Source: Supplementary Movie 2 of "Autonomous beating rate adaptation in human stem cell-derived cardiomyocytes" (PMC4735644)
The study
The authors differentiate human pluripotent stem cells into cardiomyocytes as three-dimensional aggregates (embryoid bodies), stimulate them electrically for 7 days in a small bioreactor at 0.5, 1 or 2 Hz, or leave them unstimulated, and test what this does to their structure and contractile behaviour.

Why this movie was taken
It is the representative example of the 0.5 Hz group, in a set of four (unstimulated, 0.5, 1 and 2 Hz). The pulses were 2 ms at 5 V per cm. Filming was done at 37 °C, at least 20 min after stimulation was stopped, so no pacing is applied during the movie. The cells are most likely from the hES02 embryonic stem cell line (not stated for this movie). Single panel, transmitted light (the methods say phase contrast), greyscale, no fluorescent marker. Videos in the study were taken at 15 or 30 frames per second; which applies here is not stated. No clock or scale bar.

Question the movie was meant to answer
What spontaneous contractile activity, if any, does an embryoid body from the 0.5 Hz group show without pacing, where, and at what rate and regularity?

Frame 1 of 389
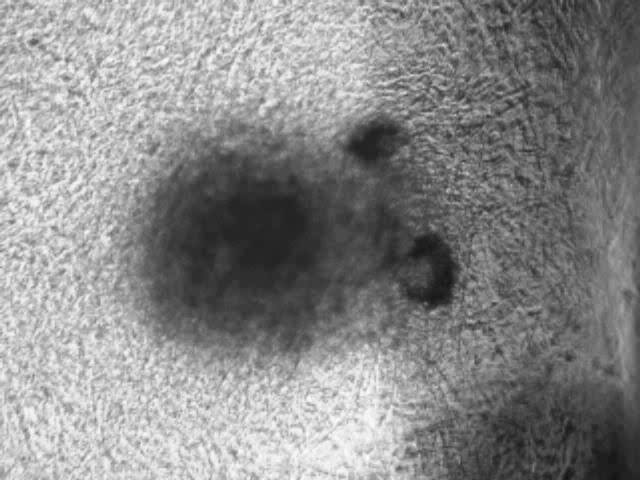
The system is an embryoid body, a three-dimensional cluster in which human pluripotent stem cells have differentiated into cardiomyocytes, usually alongside non-muscle cells. It appears as a dense mass because many cell layers block the transmitted light; the core is thickest and the rim thinner. Two compact, darker knobs sit along one flank, joined to the main body by paler tissue, and are probably smaller aggregates or buds. The textured surroundings could be a cell layer or a supporting gel; this frame cannot decide. Without a marker, I cannot tell which regions are muscle.

In young cardiomyocytes generally, membrane pacemaker currents and rhythmic calcium release from the sarcoplasmic reticulum bring the cell to threshold. Calcium entry then triggers further release, calcium binds troponin, and the sarcomeres shorten. Gap junctions pass the excitation on, so a few fast cells can drive a whole cluster, while non-muscle cells are pulled passively.

This body received 0.5 Hz pulses for seven days, but pacing stopped at least 20 minutes ago, so any beat now must arise within the tissue. The aggregate looks intact, but one frame cannot show whether it is resting or contracting; that requires repeated displacement and recoil, with the intervals giving rate and regularity.

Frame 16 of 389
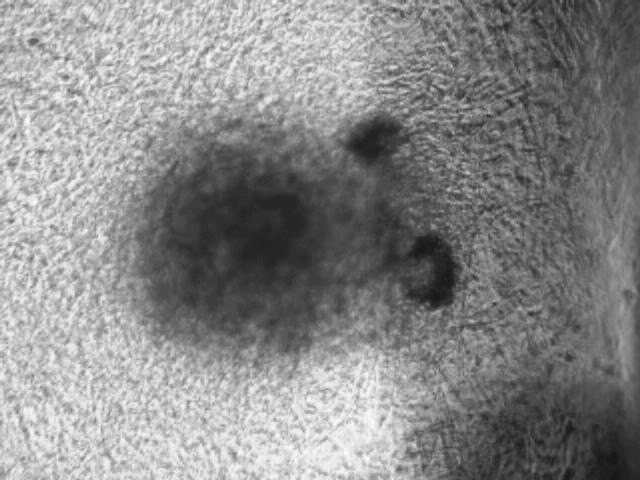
The embryoid body is probably relaxing from a beat already under way when filming began. Its core starts compact and very dark, then pales and spreads mostly within the first five frames, roughly 0.2 to 0.3 s at either possible frame rate. The two knobs also move very slightly apart, which fits tissue recoiling. The body then stays nearly still through frame 16, as expected of a pause between beats.

In cardiomyocytes generally, relaxation follows when SERCA returns calcium to the sarcoplasmic reticulum and the sodium-calcium exchanger exports the rest. Calcium leaves troponin, crossbridges detach, and stretched matrix and neighbouring cells pull the muscle back. Here the main mass probably contains the muscle, with the knobs carried passively.

The first note's dark core therefore probably reflected contraction as well as resting thickness. A focus shift or start-of-file compression could contribute to the paling, so a repeat is needed to confirm beating and give a rate.

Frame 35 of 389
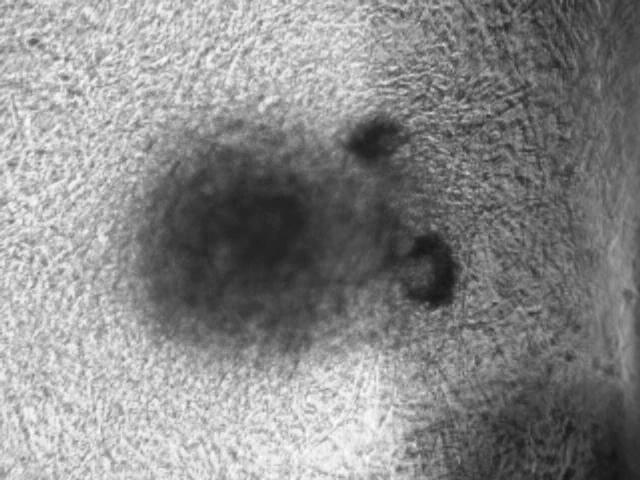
The embryoid body beats again without pacing. It rests through frame 25, then by frame 29 its core darkens and packs together while the upper rim is drawn inward. It holds that state at frame 32 and is only partly paler at frame 35, so relaxation is under way. This repeat supports reading the opening paling as relaxation rather than a focus or compression effect.

Contraction develops within about four frames (0.13 or 0.27 s at the two possible rates). The broad involvement of the main mass suggests that coupled cardiomyocytes fire nearly together, probably through gap junctions. Shortening muscle would thicken and crowd the tissue, so less light passes. The pull reaches beyond the body: the textured layer around it is drawn toward the mass and stretched, so the two are mechanically attached. Both knobs are pulled in as well, by about a fifth to a quarter of the rim's excursion and together with the layer beside them, which fits passive carriage.

The two relaxations lie roughly 30 to 35 frames apart: near 1 Hz at 30 frames per second, or near 0.5 Hz at 15. Only the slower reading would match the former pacing, and one interval cannot show regularity.

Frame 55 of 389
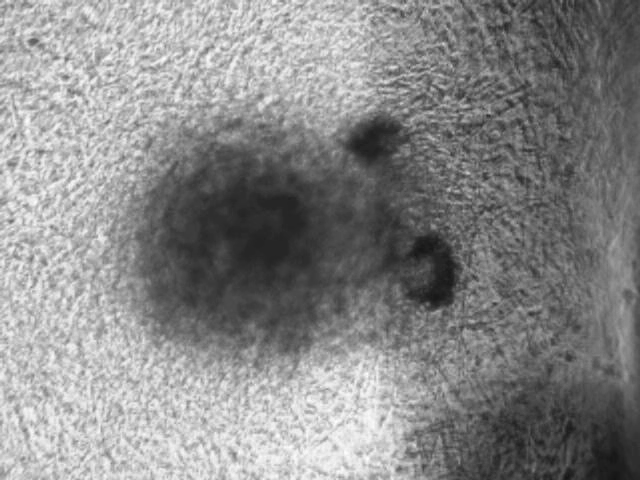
The embryoid body finishes relaxing and then stays in diastole. Its core loses the remaining density mainly between frames 35 and 38, with little further change after about frame 42. The rim texture then holds its place through frame 55, so no new beat has started. Counting from the darkening seen by frame 29, the contracted phase lasted about 10 to 13 frames (roughly 0.3 to 0.4 s at 30 frames per second, or 0.7 to 0.9 s at 15).

The quiet tissue is probably not electrically idle. In stem cell-derived cardiomyocytes generally, weak inward-rectifier potassium current leaves the resting membrane unstable, so pacemaker current and sodium-calcium exchange can depolarise it slowly toward threshold. This happens without shortening, so the movie cannot show it directly.

No area twitches out of turn during the pause, which fits muscle that is coupled or driven by one dominant pacemaker. The earlier pause, about 20 frames long, was similar, but regularity still depends on when the next beat comes.

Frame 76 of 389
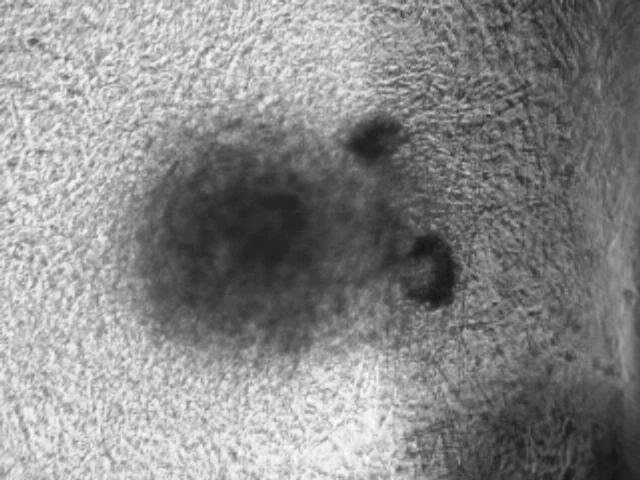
The embryoid body fires another unpaced beat, and its timing now looks regular. The core is still at rest at frame 55, is darker by frame 59, is densest near frame 62, and is partly paler by frame 65. By frame 69 the tissue is back close to its resting pattern and it stays there through frame 76. A small streak in the rim is drawn inward with the core and returns to its place, as expected of active shortening followed by elastic recoil.

This onset comes about 31 frames after the last, and the relaxations are spaced similarly. That still means about 1 Hz at 30 frames per second or 0.5 Hz at 15, so agreement with the former pacing remains unproven.

The same region contracts for a similar time, which suggests that one pacemaker site repeatedly recruits the same coupled muscle. The joining tissue and the upper rim reach half of their movement a little over half a frame before the flank opposite the knobs. The whole body is therefore recruited within about one frame. That small delay could be excitation spreading across the mass from the knob side, or simply tension taking time to reach softer tissue, which displacement alone cannot separate.

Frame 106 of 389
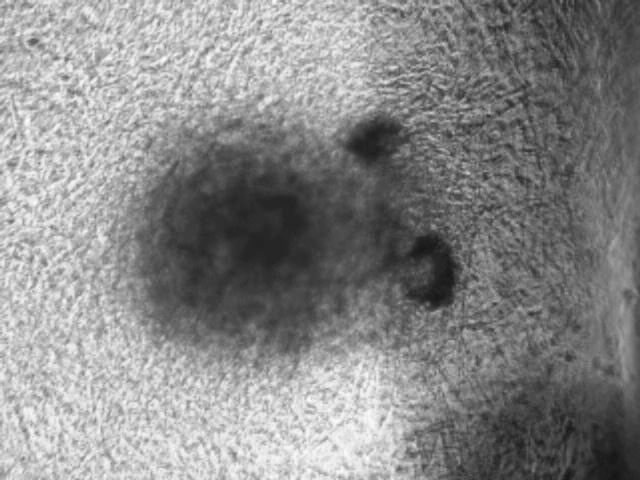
The embryoid body completes a third full unpaced beat, again on schedule. It is still in diastole at frame 86, then contracted at frame 91, with the core dense and the rim streak drawn inward. It is mostly relaxed at frame 96 and back to its resting pattern by frame 101, where it remains at frame 106.

Across the three observed onsets, the average interval is about 29 to 33 frames, or roughly 0.9 to 1.05 Hz at 30 frames per second and half that at 15. No beat is dropped and no extra one appears, which strengthens the case for a single dominant pacemaker. Even if the slower rate is right, only comparison with unstimulated bodies could link it to the earlier pacing.

The return to nearly the same resting pattern suggests that diastole is long enough for calcium to be cleared and crossbridges to detach. In cardiomyocytes generally, that interval also refills the sarcoplasmic reticulum and lets ion channels recover, which helps keep successive beats alike.

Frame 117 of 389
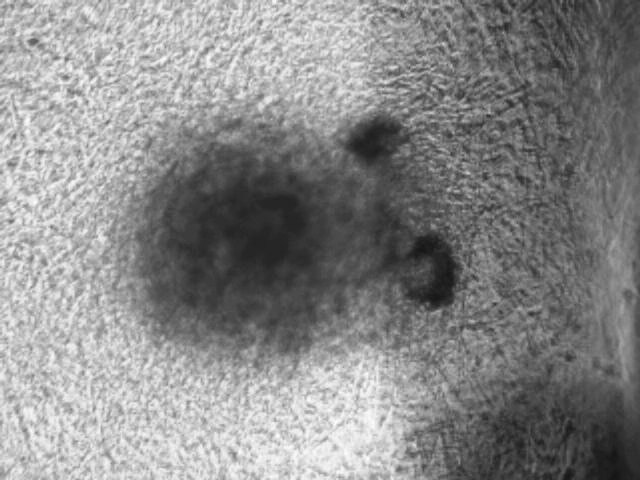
The embryoid body stays in diastole, with no new beat visible by frame 117. The core keeps its resting density, and the rim streak holds its place rather than being drawn inward. Small changes in the core's mottling are no larger than frame-to-frame noise, so they should not be read as early shortening.

Relaxed since about frame 101, the muscle has now rested for at least 16 frames. This is still within the earlier pattern, which predicts the next onset at about frames 117 to 122, so no beat has been missed. The absence of local twitches again fits muscle waiting on one dominant pacemaker, although weak or deep activity could be hidden in so thick a body.

Pacemaker cells are probably close to threshold now, but their slow depolarisation produces no shortening and cannot be seen here. The next few frames will test the rhythm: a late onset would weaken the case for regularity.

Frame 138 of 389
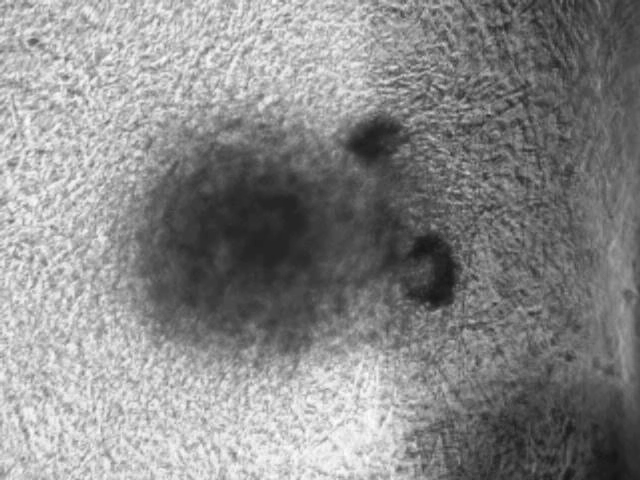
The embryoid body fires a fourth full unpaced beat, inside the window predicted from the earlier ones. The muscle is at rest at frame 117. By frame 121 it has shortened, with the core dense and enlarged and the upper rim drawn inward. It stays contracted at frame 124, is partly relaxed at 127 and has regained its resting pattern by 131, where it remains through 138.

Four onsets now give an average interval of about 29 to 32 frames, or roughly 0.94 to 1.02 Hz at 30 frames per second and half that at 15. This strengthens the case for a regular rhythm, although small beat-to-beat variation would be missed at this sampling.

Shortening takes no more than four frames, while relaxation appears more drawn out. That probably reflects abrupt calcium release in coupled cells, followed by slower pumping and crossbridge detachment. No strong–weak alternation is obvious, suggesting that calcium handling recovers fully between beats.

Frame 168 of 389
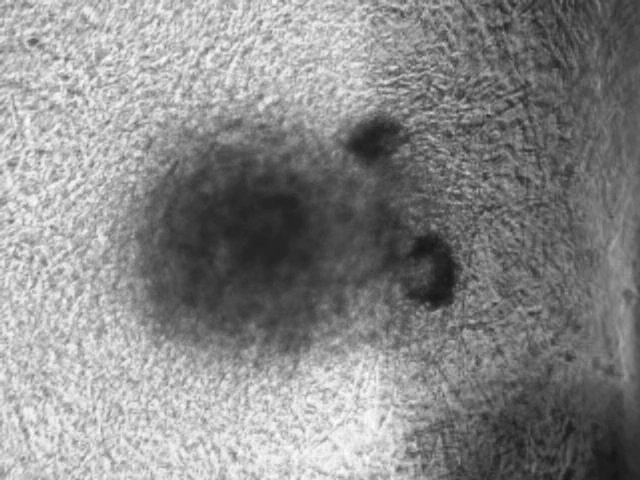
The embryoid body delivers a fifth full unpaced beat, again on time. The muscle rests through frame 148, is contracted by frame 153 with the core dense and the rim streak drawn inward, and is mostly relaxed at 158. It regains its resting pattern by 163 and holds it through 168.

Five onsets narrow the average interval to about 30 to 32 frames, or roughly 0.94 to 1.01 Hz at 30 frames per second and half that at 15. No extra or missed beat is visible, so the dominant pacemaker still appears to drive the same muscle.

The core loses much of its mottling during shortening and regains it afterward, while the rim's texture stays nearly as crisp. Tissue in the core probably thickens or moves along the light path as well as inward, so its small sideways displacement may understate the contraction. Optical density is therefore not a direct measure of force. The knobs are drawn toward the body in step with the main mass and by much less, giving no sign that they pace or beat independently.

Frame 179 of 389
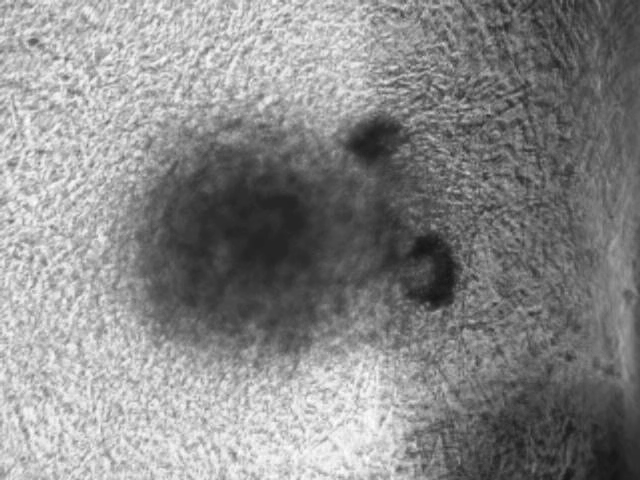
The embryoid body stays in diastole, and no new beat is visible by frame 179. The core keeps its resting density, and the rim neither draws inward nor recoils. The faint changes in mottling come and go without direction, so they do not count as early shortening.

The muscle has now been relaxed for about 16 frames since frame 163 (roughly 0.5 s at 30 frames per second, or 1.1 s at 15), much like the earlier pauses. The rhythm so far predicts the next onset at about frames 178 to 185, so this quiet stretch neither breaks the pattern nor adds an interval to it.

No part of the visible rim twitches early, which again fits tissue waiting for a shared trigger. The pacemaker cells are probably in the last part of their slow depolarisation, which an unlabelled movie cannot show. A beat within the next few frames would support the regular rhythm, and a longer pause would weaken it.

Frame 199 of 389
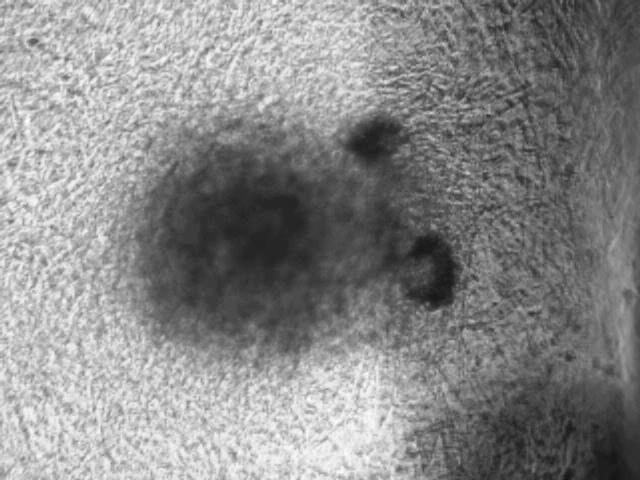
The embryoid body fires a sixth full unpaced beat, again inside the predicted window. The muscle is at rest at frame 179, and by 182 it is already most of the way into contraction, with the core darker and the rim streak drawn inward. It is at its most compact from about 184 to 186, partly relaxed at 189 and close to its resting pattern by 192, which it holds through 199.

Six onsets put the average interval at about 30 to 31 frames, or roughly 0.96 to 1.0 Hz at 30 frames per second and half that at 15. The rhythm therefore stays regular, with one dominant pacemaker still the simplest explanation.

The rim completes nearly all of its inward movement between frames 180 and 183, then holds a short plateau before recoiling more gradually. That rapid rise (about 0.1 s at 30 frames per second, or 0.2 s at 15) probably includes spread of excitation, calcium release and sarcomere shortening against elastic tissue, which this view cannot separate. The plateau probably reflects balance between remaining crossbridge force and the stretched tissue around it.

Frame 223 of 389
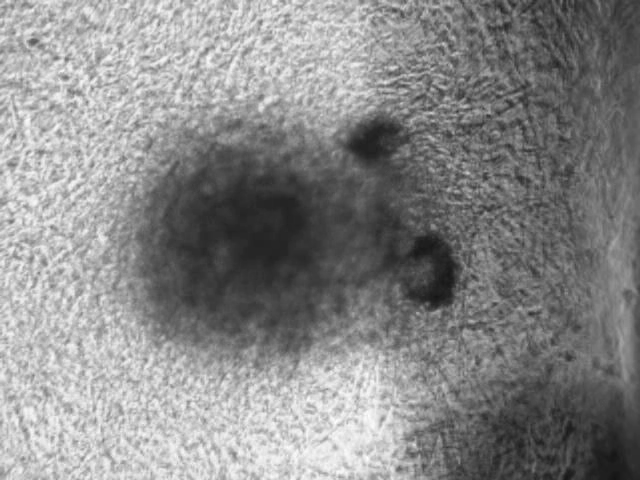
The embryoid body fires a seventh full unpaced beat and is relaxing from it by frame 223. The muscle rests through frame 211, and by 215 it is nearly fully shortened, with the core darkened. Contraction peaks near 217. By 219 the rim has begun to recoil while the core is still dense, and by 223 the core has paled and regained some of its mottling.

Seven onsets put the average interval at about 30 to 32 frames, or roughly 0.95 to 0.99 Hz at 30 frames per second and half that at 15. The rhythm stays regular, as one dominant pacemaker would produce.

The rise again takes about three frames and the fall roughly twice as long. Stem cell-derived cardiomyocytes generally lack a developed T-tubule network, so calcium release tends to start near the surface membrane and reach the cell interior later (PMC10060306). Any such lag here is too short to stand out from conduction across the body and the stretching of passive tissue, so the movie gives no evidence of it.

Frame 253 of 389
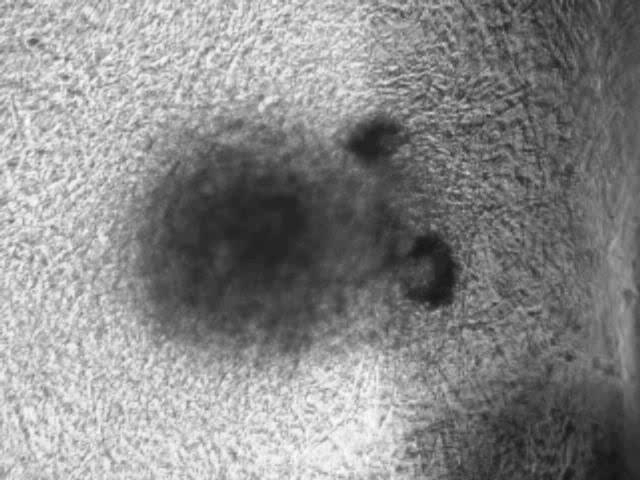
The embryoid body fires an eighth full unpaced beat, once more on time. The muscle finishes relaxing after frame 223, is close to its resting pattern by 228 and stays in diastole through 243. At 248 it is contracted, with the core dense and the upper rim drawn inward. By 253 the rim has recoiled and the core is paler but still short of its resting mottling, so relaxation is probably nearly complete, though compression blurs the core's fine texture here.

Eight onsets put the average interval at about 30.5 to 32 frames, or roughly 0.94 to 0.98 Hz at 30 frames per second and half that at 15. The earlier and later intervals overlap within the sampling error, so no drift in rate is detectable.

Pacemaker tissue in general can be suppressed by faster driving and then gradually speed up. The steady rate gives no sign of such recovery during this short recording, so the pacemaker has probably settled since stimulation stopped.

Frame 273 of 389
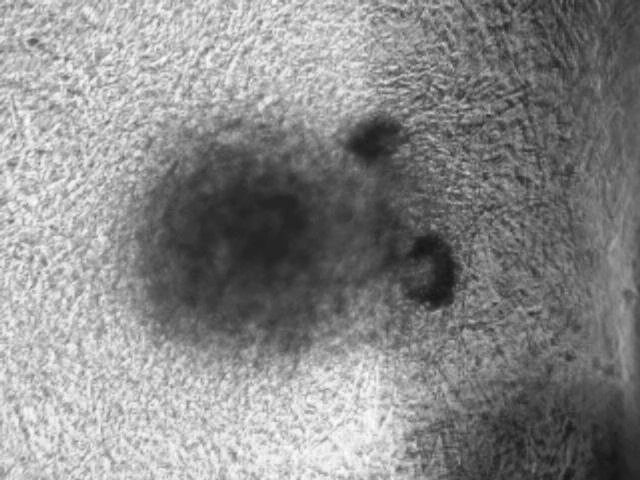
The embryoid body finishes relaxing from its eighth beat and then stays in diastole. The core regains its mottling by about frame 256, showing that what remained at 253 was only the tail of relaxation. After that the core and the rim streak hold their resting pattern through frame 273, a quiet stretch of about 17 frames (roughly 0.6 s at 30 frames per second, or 1.1 s at 15).

No small extra twitch follows the beat. In cardiomyocytes generally, an overloaded sarcoplasmic reticulum can leak calcium during diastole, and the sodium-calcium exchanger then depolarises the cell, sometimes causing an aftercontraction. The quiet muscle gives no sign of this, so calcium is probably cleared and stored stably between beats, although weak or deep events could be hidden.

The rhythm so far predicts the next onset at about frames 274 to 280, so no beat is overdue and the rate estimate is unchanged.

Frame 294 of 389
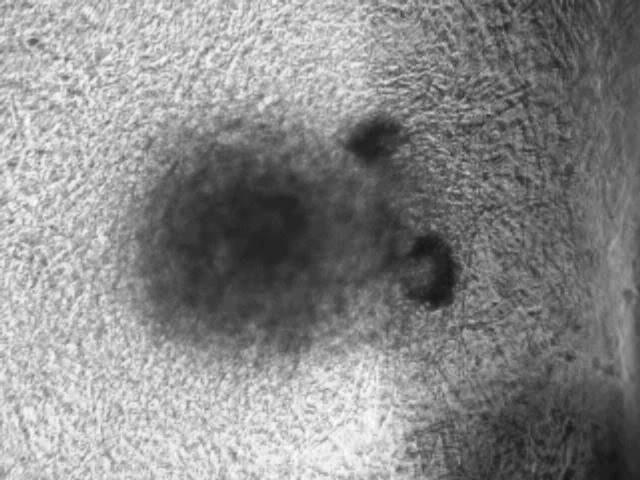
The embryoid body fires a ninth full unpaced beat, within the expected window. The muscle is at rest at frame 273. By 277 the core is dense and the rim streak is drawn inward, and both stay so at 280. Relaxation is under way at 283, and the core's mottling is largely back by 287, with little change through 294.

Nine onsets put the average interval at about 30.5 to 31.5 frames, or roughly 0.95 to 0.98 Hz at 30 frames per second and half that at 15. No slowing or weakening is visible.

Shortening and relaxation together fill about 40% of each cycle, whichever frame rate applies. In cardiomyocytes generally, L-type calcium current sustains the action potential plateau, which helps set how long contraction lasts and leaves the cell refractory. That refractoriness probably helps keep each trigger to a single beat here, although membrane voltage is not visible.

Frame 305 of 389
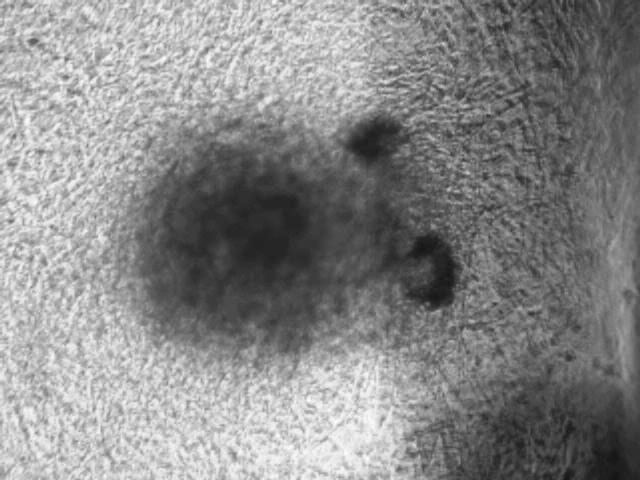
The embryoid body stays in diastole after its ninth beat, with no new shortening visible by frame 305. The core keeps its resting mottling, with only noise-level flicker. The muscle has now been largely relaxed for about 18 frames since 287 (0.6 s at 30 frames per second, or 1.2 s at 15), much as in earlier pauses. The next onset is due at about frames 304 to 308, so no beat has been missed and the rate estimate stands.

The rim never tightens during the pause. It creeps outward by only about 5% of a beat's excursion, partly in a step that compression may have added. Active tension has therefore probably fallen close to its resting level, and the slow remainder is what viscoelastic matrix and non-muscle cells would give as they settle back, although a last trace of crossbridge force could do the same. The pacemaker cells approach threshold unseen.

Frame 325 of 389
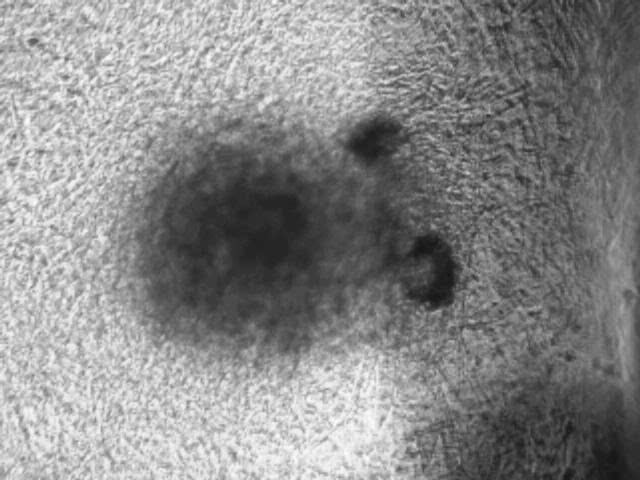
The embryoid body fires a tenth full unpaced beat, again within the expected window. The muscle is at rest at frame 305. By 308 the core has darkened, and at 312 it is dense and the rim streak is blurred. At 315 the core is paling and the streak is sharp again. The core's mottling is largely back by 318, and the tissue then rests through 325.

Ten onsets put the average interval at about 30.7 to 31.4 frames, or roughly 0.95 to 0.98 Hz at 30 frames per second and half that at 15. A constant cycle of about 31 frames fits every onset, so any variation must be within a few frames.

In one study of embryonic stem cell-derived cardiomyocytes, clusters kept a steadier rhythm than isolated cells and beat more slowly than their fastest members, although clusters of mouse primary heart cells were not always steadier (PMC8178324). Coupling may steady the beat here in the same way. The rhythm could then be a collective one rather than that of a single fast site, although neither the pacemaker site nor the coupling is visible.

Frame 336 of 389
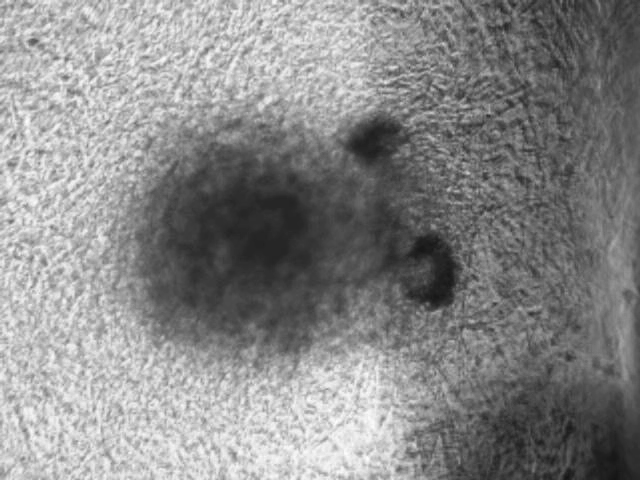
The embryoid body stays in diastole after its tenth beat, with no new shortening visible by frame 336. The core and rim keep their resting pattern, and the paler tissue joining the main mass to the knobs shows no steady pull in either direction. The slight softening of its texture is no larger than compression flicker. The muscle has been largely relaxed for about 18 frames since 318 (0.6 s at 30 frames per second, or 1.2 s at 15), matching earlier pauses. With a cycle of about 31 frames, the next onset is due at about frames 336 to 339, so no beat is overdue and the rate estimate stands.

The stillness of the joining tissue gives no sign that the knobs beat on their own between the main beats. Each main beat has carried them along, so they are not fixed in place. They may contain little working muscle, or be too stiff and compact to show a weak contraction; without a marker, the movie cannot decide.

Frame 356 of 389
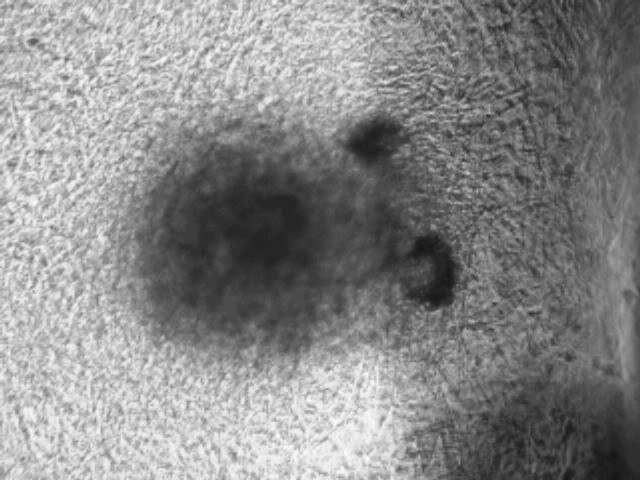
The embryoid body fires an eleventh full unpaced beat, right where the 31-frame cycle predicted it. The muscle begins to shorten between frames 336 and 339, as the core's mottling darkens, and it is densest near 343 with the rim streak drawn slightly inward. Relaxation is under way at 346. The resting pattern is nearly back by 349, then holds through 356.

Eleven onsets keep the average interval at about 30.7 to 31.4 frames, or roughly 0.96 to 0.98 Hz at 30 frames per second and half that at 15. The first and latest beats look alike in extent and course.

Cardiomyocytes generally spend ATP on crossbridge cycling, on SERCA and on restoring sodium and potassium gradients. This repeatable contraction and full recoil suggest that energy supply keeps pace over the recording, although optical density cannot measure force, and poorly oxygenated cells deep inside could go unnoticed.

